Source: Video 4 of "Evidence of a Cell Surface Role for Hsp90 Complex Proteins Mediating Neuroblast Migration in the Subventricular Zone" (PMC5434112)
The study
The authors culture small explants of the subventricular zone from newborn (P0-P7) Swiss mice in diluted Matrigel. Neuroblasts leave these explants in chains, sliding over each other. The authors test whether chaperones (Hsp90, Hsp70) and the co-chaperone HOP/STI1 have a role in this migration, using antibodies and chemical inhibitors.

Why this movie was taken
It belongs to the inhibitor tests. From the file order and frame count it is most likely the VER155008 (Hsp70 inhibitor, 10 nM) movie, with a recording before the drug followed by one with it; the frames shown carry no label, so this and the point where the drug starts are not certain. Transmitted-light images of live, unlabelled cells from 1 day in vitro, at 37°C and 5% CO2; no fluorescent marker. Single panel. For VER155008 the paper states one image per minute for 3 h, for both the before and the treatment recordings. No clock or scale bar is visible in the frames shown.

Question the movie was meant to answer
Does the inhibitor change how the neuroblasts and their chains move, and if so, how and when?

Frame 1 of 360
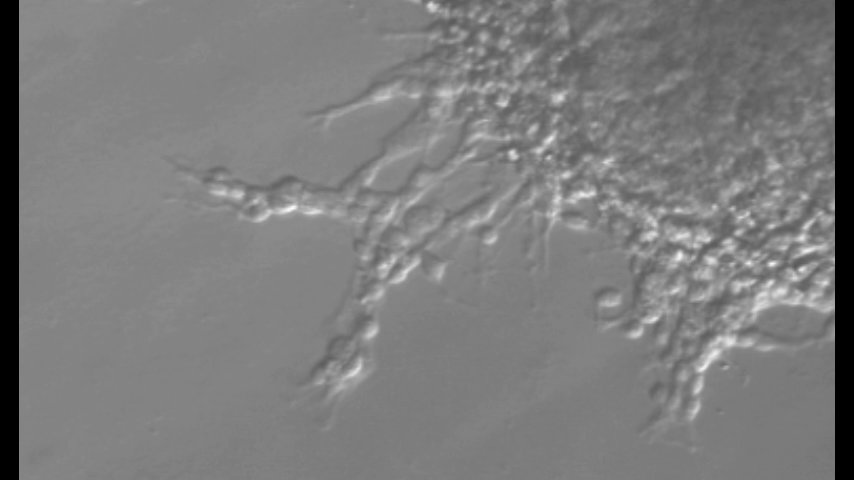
The subventricular zone explant is already shedding neuroblasts by chain migration. Its dense cell mass feeds several cords of small cells into the Matrigel, and fine processes splay from the cord tips, probably the leading processes and growth cones of the front cells. One cord reaches far out sideways, a second branches from the same base, and a shorter, thicker one leaves the lower margin, so the cells have clearly been migrating before recording began.

In other work, neuroblasts in such chains use one another as substrate. Each extends a leading process, adheres to its neighbours, then pulls its nucleus forward with microtubule motors and actomyosin, so a chain is a stream of sliding cells and its tip can advance, pause or retract. The beaded outline here fits somata packed end to end, while the smooth stretches nearer the explant are probably bundled processes or elongated cells. A round cell beside the lower margin has little visible contact with the chains; one frame cannot say whether it is detached, dividing or dying.

If this is the VER155008 movie, the test is whether Hsp70, which folds and remodels client proteins, supports this sliding. This frame most likely precedes the drug, making it the baseline for tip advance, soma movement and chain cohesion.

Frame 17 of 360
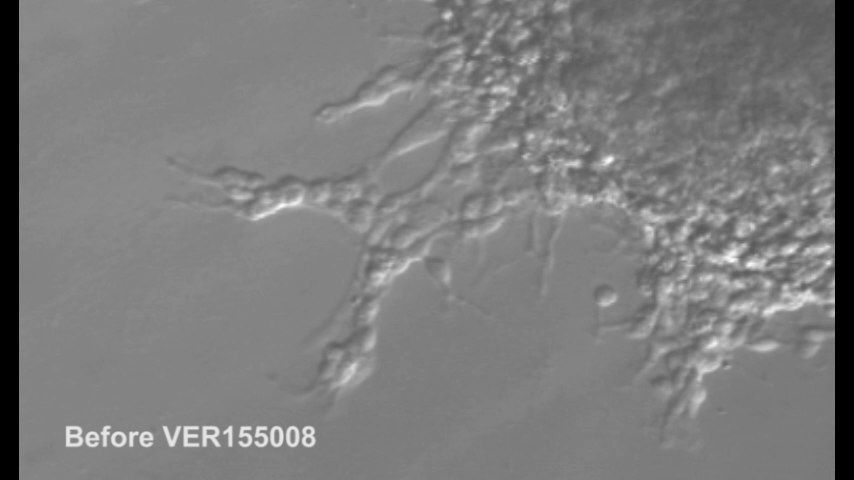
Without drug, the neuroblasts are rearranging within about 16 minutes (at one image per minute) while the main chain tips hardly advance. The movie now carries a "Before VER155008" label, so the inhibitor is confirmed and this is baseline. Swollen somata shift along the strands between the explant and the branch point, and the strands regroup, which fits cells sliding over one another.

Fine processes at the tip of the descending branch shorten, while the sideways chain keeps its front processes and its somata pack closer behind them. In the short upper cord, the pointed tip becomes blunt and swollen, possibly because a soma caught up with its process or the process retracted. A cell hanging below the branch point now has a long, thin process probing the Matrigel.

At the explant margin, cells withdraw from the edge, leaving a smooth bay. The round cell there loses its direct contact with the margin and becomes more spherical, but a thin stalk still joins it to a process from the explant, so it is anchored rather than free; division or death remains possible.

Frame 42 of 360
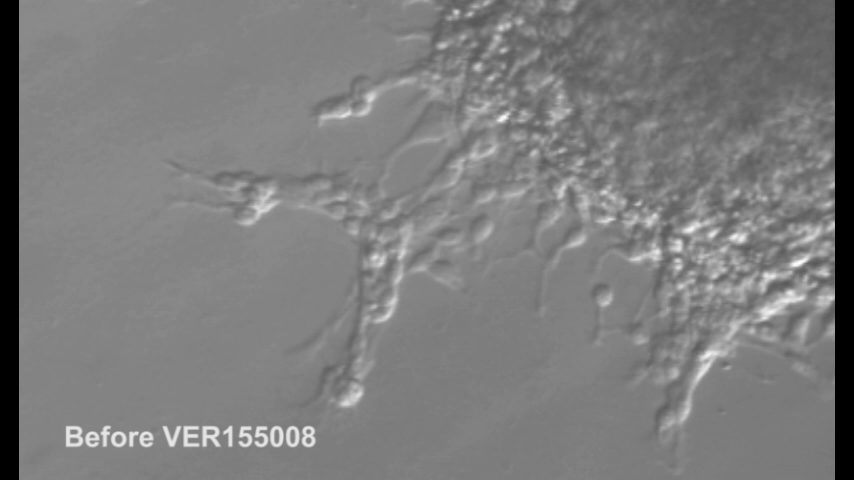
The neuroblasts keep streaming while most chain fronts hold position, so over these 25 baseline minutes cell traffic and tip advance are largely uncoupled. In the descending branch, somata redistribute into a rounded cluster at the tip and a group near the branch point, leaving a slender stretch between them, while fine side processes probe the Matrigel. The sideways chain keeps its front processes as its somata regroup behind them. In the short upper cord, a second distinct soma bulges behind the blunt tip, favouring cell arrival there over simple process retraction.

New cells leave the explant at the bay, where somata move out behind a long process already extended, as expected if the leading process goes first and the nucleus follows. The lower cord draws into a straighter, narrower bundle and its tip advances slightly, probably through tension and cell alignment.

The round cell keeps its thin stalk to the process from the explant margin and hardly moves, which fits an anchored cell.

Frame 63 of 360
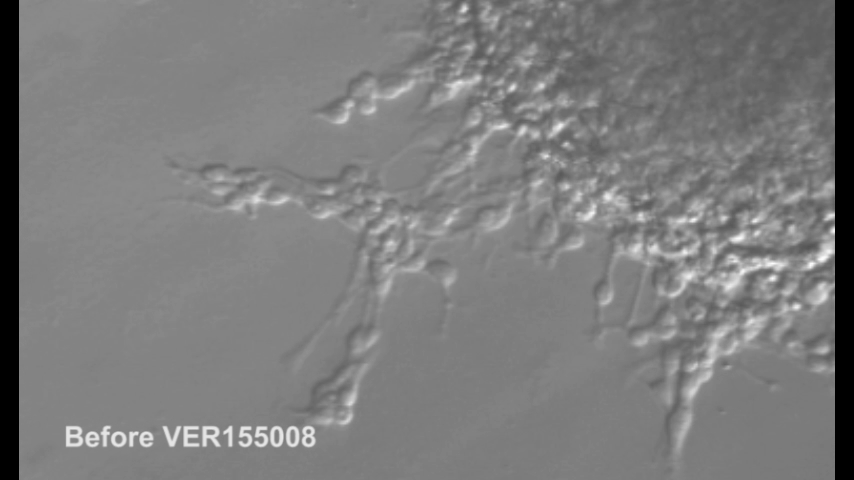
The neuroblasts keep supplying the chain fronts, and in the descending branch this traffic now turns into advance. Somata leave the branch-point side and join the tip cluster, which moves outward by roughly one cell body in about 21 minutes. In the sideways chain, somata move up into the front processes while the tip barely shifts, as if bodies are catching up with established leading processes. More somata also bead along the short upper cord, its tip nearly stationary.

Side cells are exploring: the cell below the branch point rounds up and sends a new thin process into the Matrigel. By contrast, the bay cells' long process shortens to a stub with little soma advance, so it was not a committed path as I suggested earlier.

The round cell elongates between two processes, one reaching the explant margin, which makes it look like a living bipolar neuroblast and argues against death or division. Baseline motility thus already includes pauses and retractions.

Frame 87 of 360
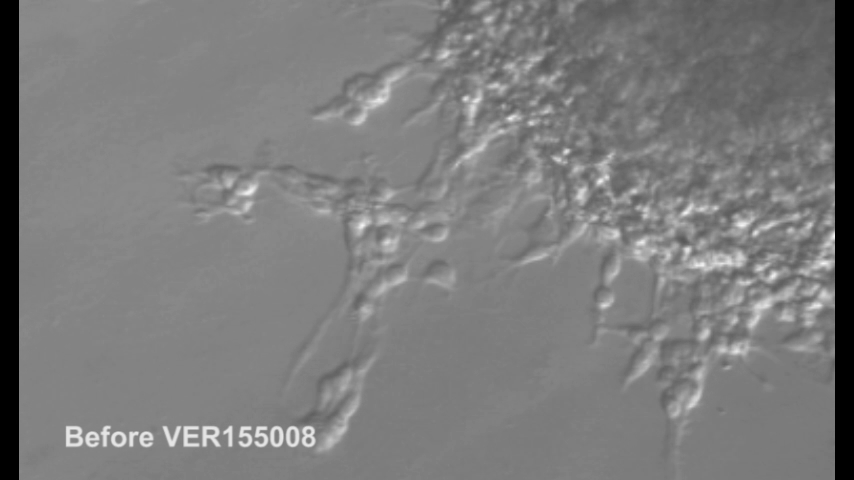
The neuroblasts are now using each other's processes as tracks, most clearly beside the lower margin. There a second soma slides out of the explant along the stalk of the round cell and stops just behind it. That supports a living, anchored neuroblast and looks like a small chain forming. Nearby, another cell emerges within about 12 minutes with a tapered leading process. In the lower cord, somata gather into a bulge behind a thin process that still reaches ahead.

The descending branch's tip cluster advances by another cell body or so and elongates, while other somata collect near the branch point, leaving a thin strand between them. The sideways chain behaves differently: its front processes shorten, its tip stalls and its front cells bunch up, joined to the followers by a narrow bridge, probably because adhesion holds while cell speeds differ.

The cell below the branch point withdraws its probing process, whereas a bay cell extends a new one. Local stalling and stretching of chains therefore occur without the drug.

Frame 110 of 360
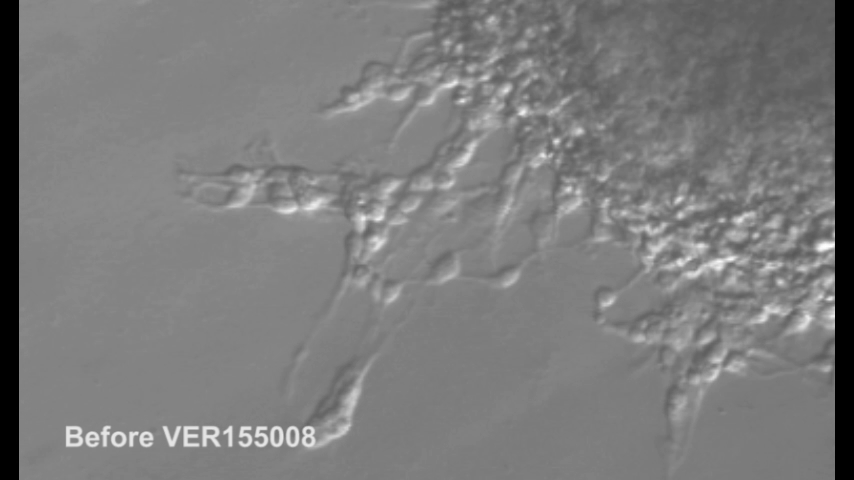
The neuroblasts are building new routes between explant and chains, still before the drug. A bay cell extends its process until, within about 10 minutes, it meets the cell below the branch point; its soma then moves quickly out along this bridge before slowing. That fits process-first, nucleus-second migration, and contact or tension on the bridge may help guide the soma. Other cells from the explant margin send long processes into the same space.

The sideways chain repairs its weak point: somata fill the narrow bridge and front processes straighten, while the tip barely advances, suggesting adhesion lets the chain recover from stretching. The descending tip cluster compacts into a spindle without clear advance. In the lower cord, the bulge breaks up as somata enter the process ahead, while cells beside it merge into a broader group.

The small chain at the round cell does not last: the second soma slides back toward the explant, leaving a thin, reoriented stalk. Baseline migration therefore includes reversals.

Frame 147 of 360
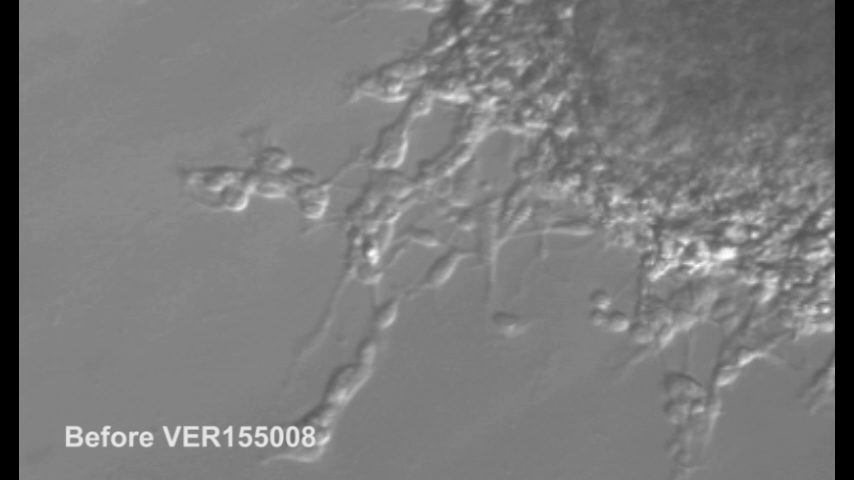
Still without drug, the neuroblasts redistribute so strongly that one chain fills while another comes apart. Somata leave the branch point for the descending branch. The bridge soma slides up against the cell below the branch point within about 12 minutes and their outlines merge as the bridge loses its link to the explant; one distinct soma remains there, its process reaching the file. The thin strand becomes a nearly continuous file of cells, whose tip advances modestly behind a flattened front process.

In the sideways chain, somata fill the front processes, but the tip stalls. Over roughly the last 12 minutes the rear thins to fine threads, leaving the front cells as a nearly isolated cluster, probably because followers moved elsewhere while front adhesion held. The chain's earlier repair was therefore temporary.

Near the short upper cord, which shortens, a process reaches the branch point and somata then follow it, again process first. Another cell moves beyond the bay and ends rounded, with little visible contact. In the lower cord, somata clump beside a thinner strand, while at the lower margin a soma slides out of the explant along a process until it lies close to the tethered round cell. Baseline thus includes chain rupture, so a break under VER155008 would not alone indicate Hsp70 inhibition.

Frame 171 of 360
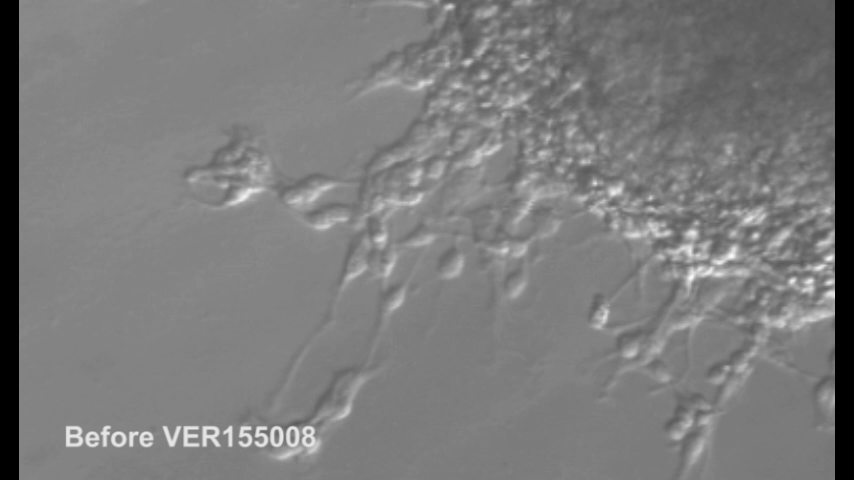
Still without the drug, the neuroblasts reinforce the branch point as the descending branch thins. Over about 24 minutes, somata pour from the explant into the separate strands there and close most gaps between them, forming a broad stream. The sideways chain's front cells round up into a compact cluster without advancing, while elongated followers move in behind and restore a cellular link, so its near-isolation was temporary.

In the descending branch, the tip group contracts slightly, its front nearly stationary, while the cells behind stay near the branch point. The file parts into fine threads, probably because fewer followers enter. A long process growing alongside nearly reaches the tip group and may offer a new track.

The cell beyond the bay slides back toward the explant on a stalk, so it was probably still tethered. At the lower margin, a new file of somata advances along processes. Within about 9 minutes, the soma that had slid out from this margin reaches the round cell's stalk and becomes its round partner, so the pair forms by migration, not by a visible division. The two then draw together into one small, grainy outline, which probably reflects overlap, though shrinkage or early death is possible.

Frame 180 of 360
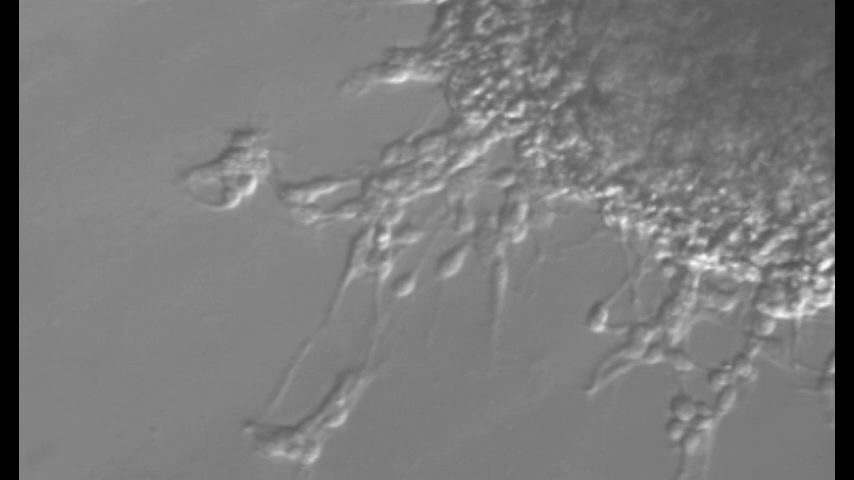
The neuroblasts end the baseline still moving actively, filling existing tracks while the sideways chain loosens again. Its followers stretch into thin, tapered cells, but no distinct cellular bridge now joins them to the compact front cluster, so the link restored earlier was also short-lived. Their rear somata align into a tighter stream as cells leave the adjoining explant margin.

Below the branch point, an elongated soma enters a long process already extended into the Matrigel, again process first. A neighbouring soma instead slips back toward the branch point. The process beside the descending branch now appears to touch the tip group, perhaps completing an alternative track.

At the lower margin, a pointed front process reaches forward as somata join the file behind it. The small, grainy tethered body becomes smoother and drop-shaped, weakening the case for early death.

The "Before" label has disappeared, but the cells move without an abrupt jump, so these changes cannot yet be attributed to VER155008.

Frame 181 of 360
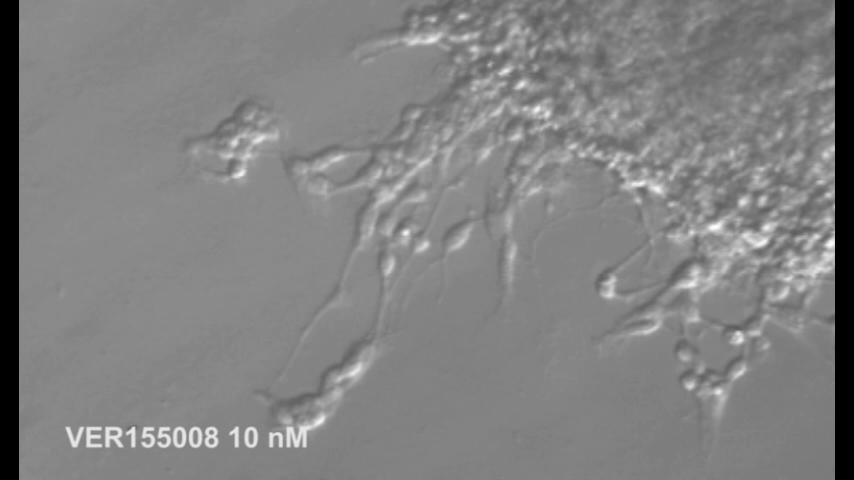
The neuroblasts enter the VER155008 (10 nM) recording with their chains largely intact, so this first treated frame is a starting point rather than evidence of a drug response. The whole field has shifted and refocused, which points to a pause around drug addition. Once the two frames are aligned, the chains differ about as much as baseline frames 8-12 minutes apart, so roughly ten minutes of ordinary movement, or less given the refocusing, separates them.

Relative to its neighbours, a soma has entered the strand feeding the descending branch. The tip group there is more compact and keeps its thin front process, and its front has not drawn back. The short upper cord is slimmer and its somata less bunched, while the sideways front cluster has become a looser group of distinct round cells, still without a clear cellular bridge to its followers. In the lower cord, the somata have spread apart and some lie closer to the explant.

The drop-shaped outline keeps both tethers, further weakening the case for death. All these changes resemble baseline sliding, stalling and reversal, so any Hsp70-dependent effect must show as a sustained departure from here.

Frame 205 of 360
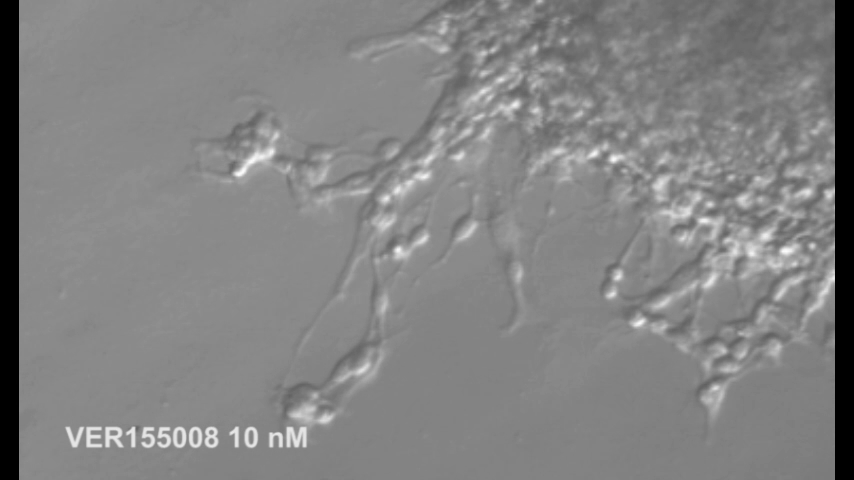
The neuroblasts remain motile about 24 minutes into the VER155008 recording, but several front cells lose reach. In the descending branch, the tip group rounds up, its front process shortens to a stub and its leading edge draws back slightly, even as a soma slides outward along the strand behind it. At the lower margin, the pointed front process retracts within about 8-12 minutes and its soma rounds up. Neighbouring somata then line up with it, linking this file to the lower cord, whose cells gather toward the tip.

This is not a general arrest: a bay cell still extends its process and moves its soma outward. The sideways front cluster compacts, and a narrow cellular link to its followers returns, so adhesion persists. The chains as a whole change shape a little more slowly over these first 20 minutes, but they did the same in the first 20 minutes of baseline, so handling could explain it.

The drop-shaped outline resolves into two rounded somata on the same tethers, as expected if it was the overlapping baseline pair.

Weakened protrusion or adhesion turnover could be an early Hsp70-dependent effect, but baseline fronts also retracted, so persistence is the test.

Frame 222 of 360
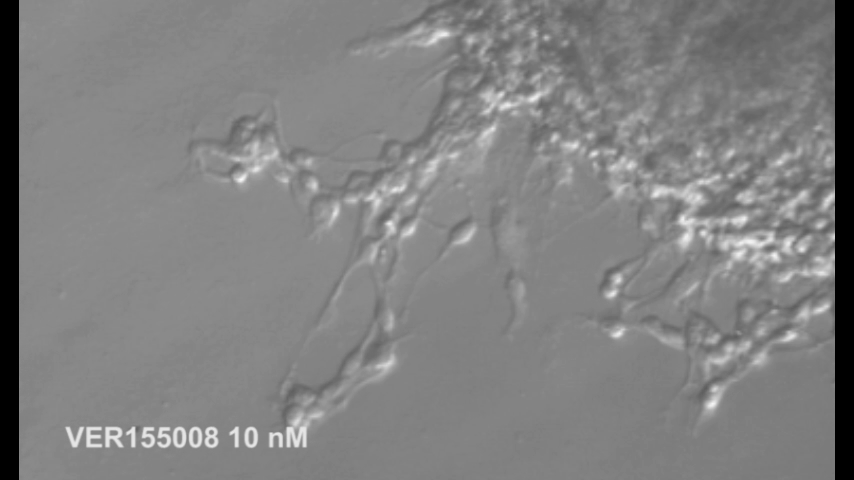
Neuroblasts regain front reach about 41 minutes into the VER155008 recording, weakening the case for an early, lasting loss of protrusion. At the lower margin, the front cell whose process had retracted extends a new one within about 6–8 minutes and its soma slides outward roughly one cell body, leaving a thin link to its followers. Protrusion and soma movement therefore still work there.

Traffic behind is uneven. In the nearby strand from the explant, the thick somata give way to thin processes, probably as cells slide back, while lower-cord cells merge into a stream beside a wider gap at the explant margin. Sideways-chain followers line up as a beaded file and keep their link to the front cluster, which loosens without clear advance. A soma enters the strand alongside the descending branch, whose tip group narrows but does not advance.

The tethered pair persists. Most fronts stall, as before drug, so no clear Hsp70-dependent departure is visible yet.

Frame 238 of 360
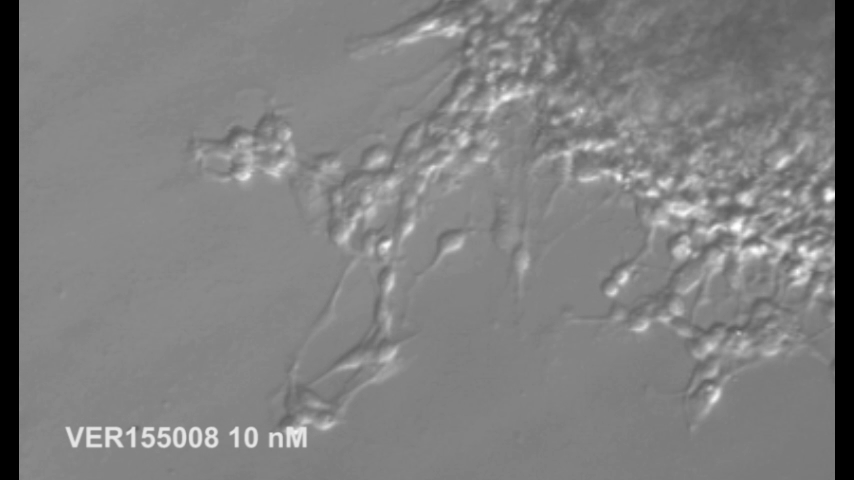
Neuroblasts shift from elongated files toward rounded clusters about 57 minutes into VER155008, the first change shared by several chains. Sideways-chain followers gather at the branch point within about 8 minutes, forming a knot of distinct round somata, while their link to the front cluster thins and that cluster rounds up without advancing. The descending tip group instead loosens into separate strands.

At the lower margin, the front soma slips back about one and a half cell bodies toward its followers, yet its long front process remains, so here nuclear advance fails rather than protrusion. The bay soma also slides back, leaving a thin, straight process ahead. Lower-cord somata bunch together, and in the last few minutes their thick arm to the explant gives way to threads. The tethered pair persists on what now looks like one stalk.

Weaker traction or altered adhesion could explain this, and Hsp70 inhibition may contribute. But somata still move, slight refocusing may exaggerate rounding, and baseline chains also clumped, so persistence remains decisive.

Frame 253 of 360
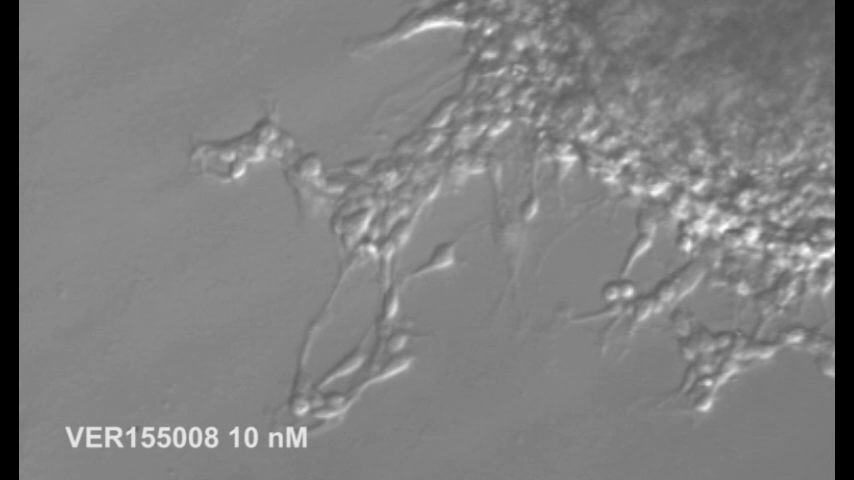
Neuroblasts still slide actively 72 minutes into VER155008, and part of the clustering reverses, so it was not a stable state. Elongated cells stream from the explant into the branch-point knot, and a round soma enters the thinned link to the sideways front cluster. At the lower margin, somata align into a thick file from the explant, whose front cells send out new processes, while its link to the lower cord opens.

Some fronts nevertheless lose ground. The descending tip group draws back by up to about one cell body, and the upper cord tapers as its bulk sits nearer the explant. The bay soma slides farther back, fastest over about five minutes, leaving its front process extended. The lower cord's front soma instead edges outward by about half a cell body; its pointed process fades while finer ones spread toward the neighbouring file, so it redirects rather than retreats.

The tethered pair turns side by side while another soma slides out along its stalk, the same way the pair itself formed before the drug.

Protrusion and sliding thus persist while outward progress falters in places, perhaps from weaker traction or polarity under Hsp70 inhibition; baseline reversals still prevent firm attribution.

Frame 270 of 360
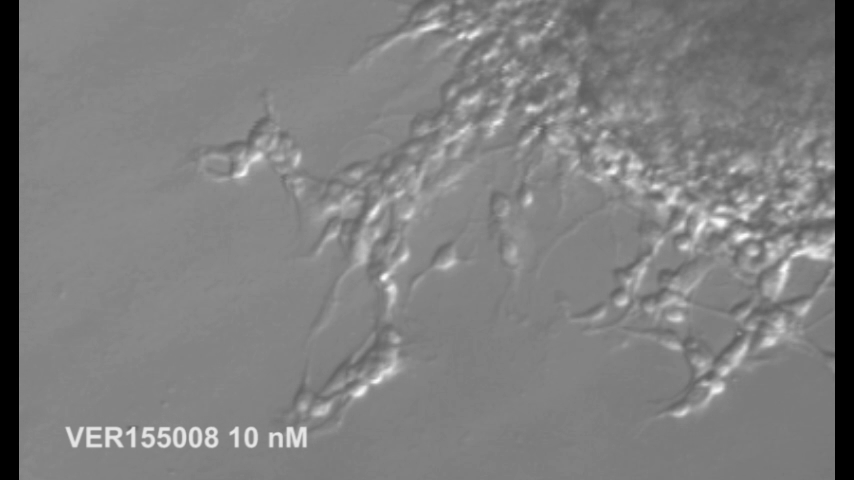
Neuroblasts recover outward progress in one chain about 89 minutes into VER155008, which weakens the idea of a steady loss of traction. In the lower cord, somata line up from a bunched cluster into a straight file, and its front moves out by one to two cell bodies behind a pointed process. New arms from the explant feed this cord, while thin processes reconnect it to the neighbouring file. That file breaks into small groups as its somata slide along these cross-links.

The descending branch gathers its separate strands into one dense cord, with its tip nearly stationary, so cohesion increases without advance. The sideways front cluster compacts and draws back slightly, its link thinning to a thread. In the last 6–9 minutes, somata appear along a bay process already in place, again process first.

The tethered pair realigns along its stalk toward the outer process, as migrating neuroblasts would. Adhesion, protrusion and soma movement thus all persist; any Hsp70-dependent effect is uneven or subtle.

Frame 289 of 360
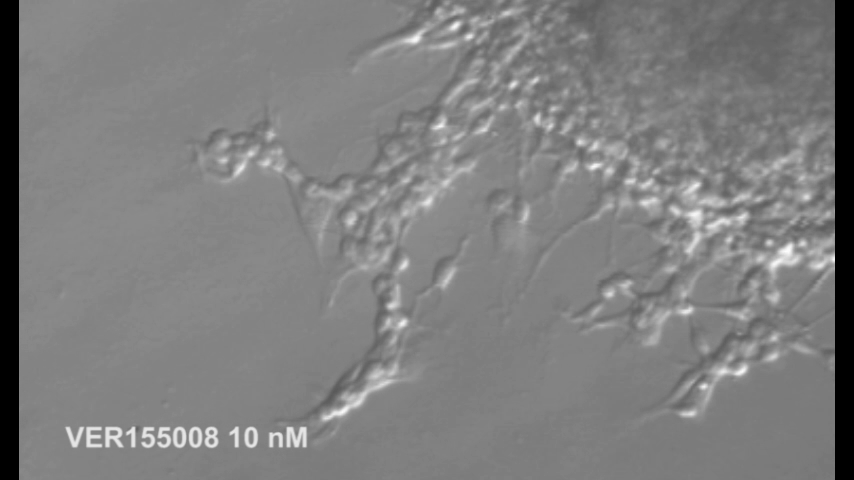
Neuroblasts still move actively 108 minutes into VER155008, but they mostly reroute and fill existing tracks without advancing the fronts. A soma leaves the lower-cord side along a process already spanning to the neighbouring file, travels fastest within about four minutes, then slows on reaching that group. This fits neighbour-to-neighbour nuclear translocation, which therefore still works. Meanwhile both groups' thick arms from the explant thin or break up, probably because cells leave faster than followers enter.

Somata fill the descending branch into one continuous beaded file, while the long alternative track beside it lets go of the tip group and shortens; its front draws back slightly. The lone cell nearby becomes a bipolar spindle reaching toward this branch. Somata also refill the sideways chain's threadlike link, with its front stationary and its cells rounder.

The tethered pair returns side by side, blurred as if out of the focal plane, so its last alignment was not sustained migration. Stalled fronts with ongoing traffic also occurred at baseline, leaving any Hsp70-dependent effect unproven.

